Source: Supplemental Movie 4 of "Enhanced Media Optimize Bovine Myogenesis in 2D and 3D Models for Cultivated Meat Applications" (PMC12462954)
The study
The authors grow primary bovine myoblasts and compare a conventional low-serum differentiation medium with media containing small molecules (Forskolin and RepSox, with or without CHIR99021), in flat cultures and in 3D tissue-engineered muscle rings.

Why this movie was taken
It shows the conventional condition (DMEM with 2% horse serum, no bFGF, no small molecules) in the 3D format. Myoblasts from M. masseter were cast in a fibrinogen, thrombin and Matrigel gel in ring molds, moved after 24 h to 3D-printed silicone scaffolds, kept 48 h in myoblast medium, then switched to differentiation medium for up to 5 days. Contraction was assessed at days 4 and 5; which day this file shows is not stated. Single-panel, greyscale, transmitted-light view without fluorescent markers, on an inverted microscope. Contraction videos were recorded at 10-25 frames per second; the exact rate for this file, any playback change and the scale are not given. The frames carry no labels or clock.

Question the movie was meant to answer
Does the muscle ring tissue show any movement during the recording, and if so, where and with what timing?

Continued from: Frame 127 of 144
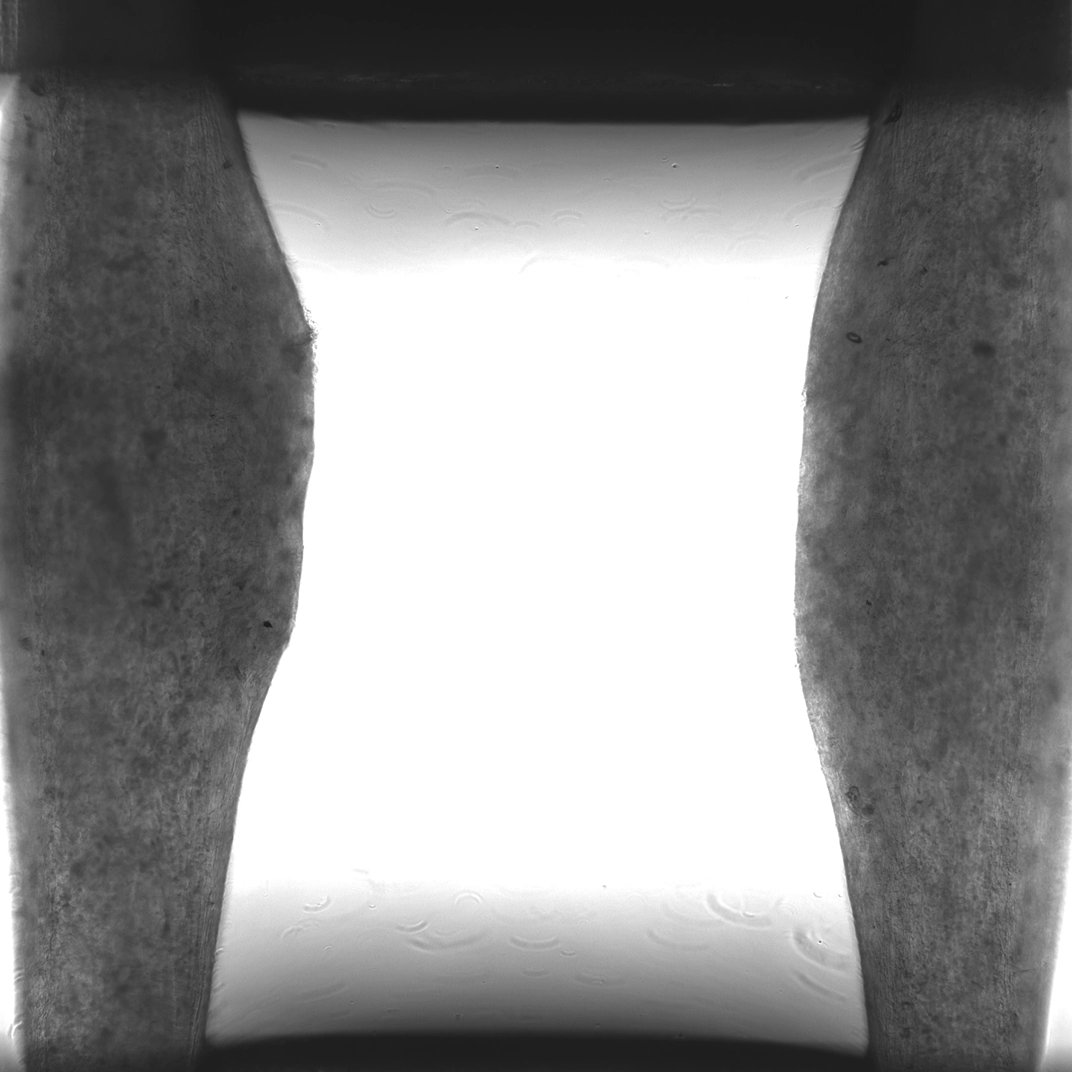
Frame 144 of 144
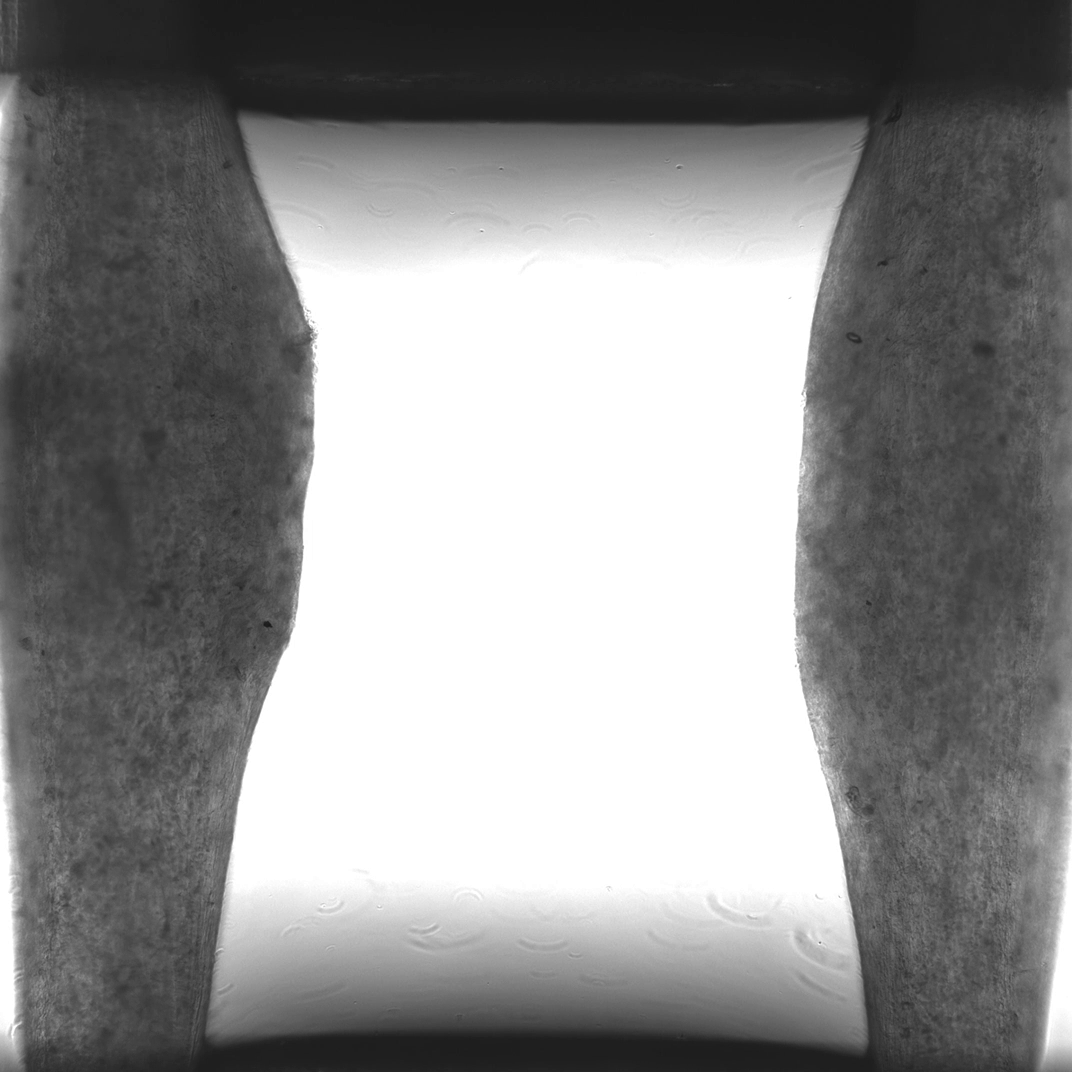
The muscle ring ends the recording as it began, with no visible contraction. In the arm with the paired inclusions, the mid-span margin, the taper and the inclusions keep their spacing, and the opposite arm's notch also stays put. The ring shows neither a brief twitch nor a slow change in tone in any frame: over 143 frame intervals, about 5.7-14.3 s if playback matches the stated rates, no part of the visible tissue moves by more than about 0.04% of the gap between the supports.

Specks between the arms keep drifting in one direction at speeds that differ several-fold, probably because they lie at different depths in the medium, while others stay fixed, probably stuck to the dish. None is jolted as a twitching arm might jolt its surroundings, although specks far from the tissue plane would report this poorly.

In low serum, this ring probably sustains tension through non-muscle actomyosin and compacted matrix, without enough synchronized myotube activity to move it. Too little fusion, incomplete sarcomeres or calcium handling, and absent excitation all remain possible; electrical stimulation, calcium imaging and sarcomere staining would help separate them.

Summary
The muscle ring is a loop of bovine masseter myoblasts in a fibrin-Matrigel gel, held under tension between silicone supports. Cells pull on and compact the matrix, and the resisting supports direct tension along each arm. In muscle cultures generally, low serum then favours cell-cycle exit, fusion into myotubes and sarcomere assembly. Contraction also needs excitation, calcium release and enough coupled force to move the surrounding tissue.

Here both arms stayed intact and anchored from frame 1 to frame 144, about 5.7-14.3 s if playback matches the stated rates. Inner margins, inclusions and lengthwise striations kept their positions in every frame, with no shortening, local strain or slow change in tone. Specks in the medium drifted in one direction past the stationary tissue, at speeds that differed several-fold, while others stayed fixed; this is probably passive flow at different depths. Cell-generated non-muscle tension and compacted matrix probably sustain the shape, but the movie cannot show their separate contributions.

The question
The muscle ring shows no visible movement, so there is no contraction site or timing to report. In all 144 frames the visible parts of both arms stay within about 0.04% of the gap between the supports, while the specks drift. The companion recordings of small-molecule rings, also 144 frames each, show what contraction looks like: their arms jump repeatedly by roughly 0.15-0.45% of that gap, for one to three frames at a time, in bouts separated by lulls of up to about 30 frames.

The movie therefore answers the question clearly for sustained movement and for twitches of that size and rhythm. It is less certain for weaker or rarer twitches: a few frames are near-repeats of the one before, and part of the ring lies outside the view. Stillness here cannot separate poor fusion, immature sarcomeres or calcium handling, and lack of excitation. One ring per medium also cannot establish how reliably the media differ.

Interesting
1. The arms bulge at mid-span, where they are at least 25% wider than those of either small-molecule companion ring, yet near one support they are about as narrow. Ordered striations are confined mainly to the inner margins of the tapers. The low-serum cells may have compacted and aligned the gel less fully; in anchored fibroblast-collagen gels, compaction correlates with tension (PMC6650198). I am fairly sure of the shape and unsure of its cause, since only one ring per medium is shown. Width measured from casting onward in several rings, with actin, myosin heavy chain and nuclear staining by position, would test it.

2. One arm has an angular inner margin with a granular, notched patch, while the other curves more smoothly. Cells may have clustered or remodelled the gel unevenly there, or the shape may date from casting. The asymmetry is clear, its origin is a guess. Imaging from casting onward, with nuclear and fibrin labels, would separate these.

3. Discrete dark inclusions persist within the arms. They could be cell aggregates, dying cells in poorly supplied tissue, or trapped debris. My confidence in any one is low. Live/dead and nuclear staining, with cleaved caspase-3 in sections, would identify them.

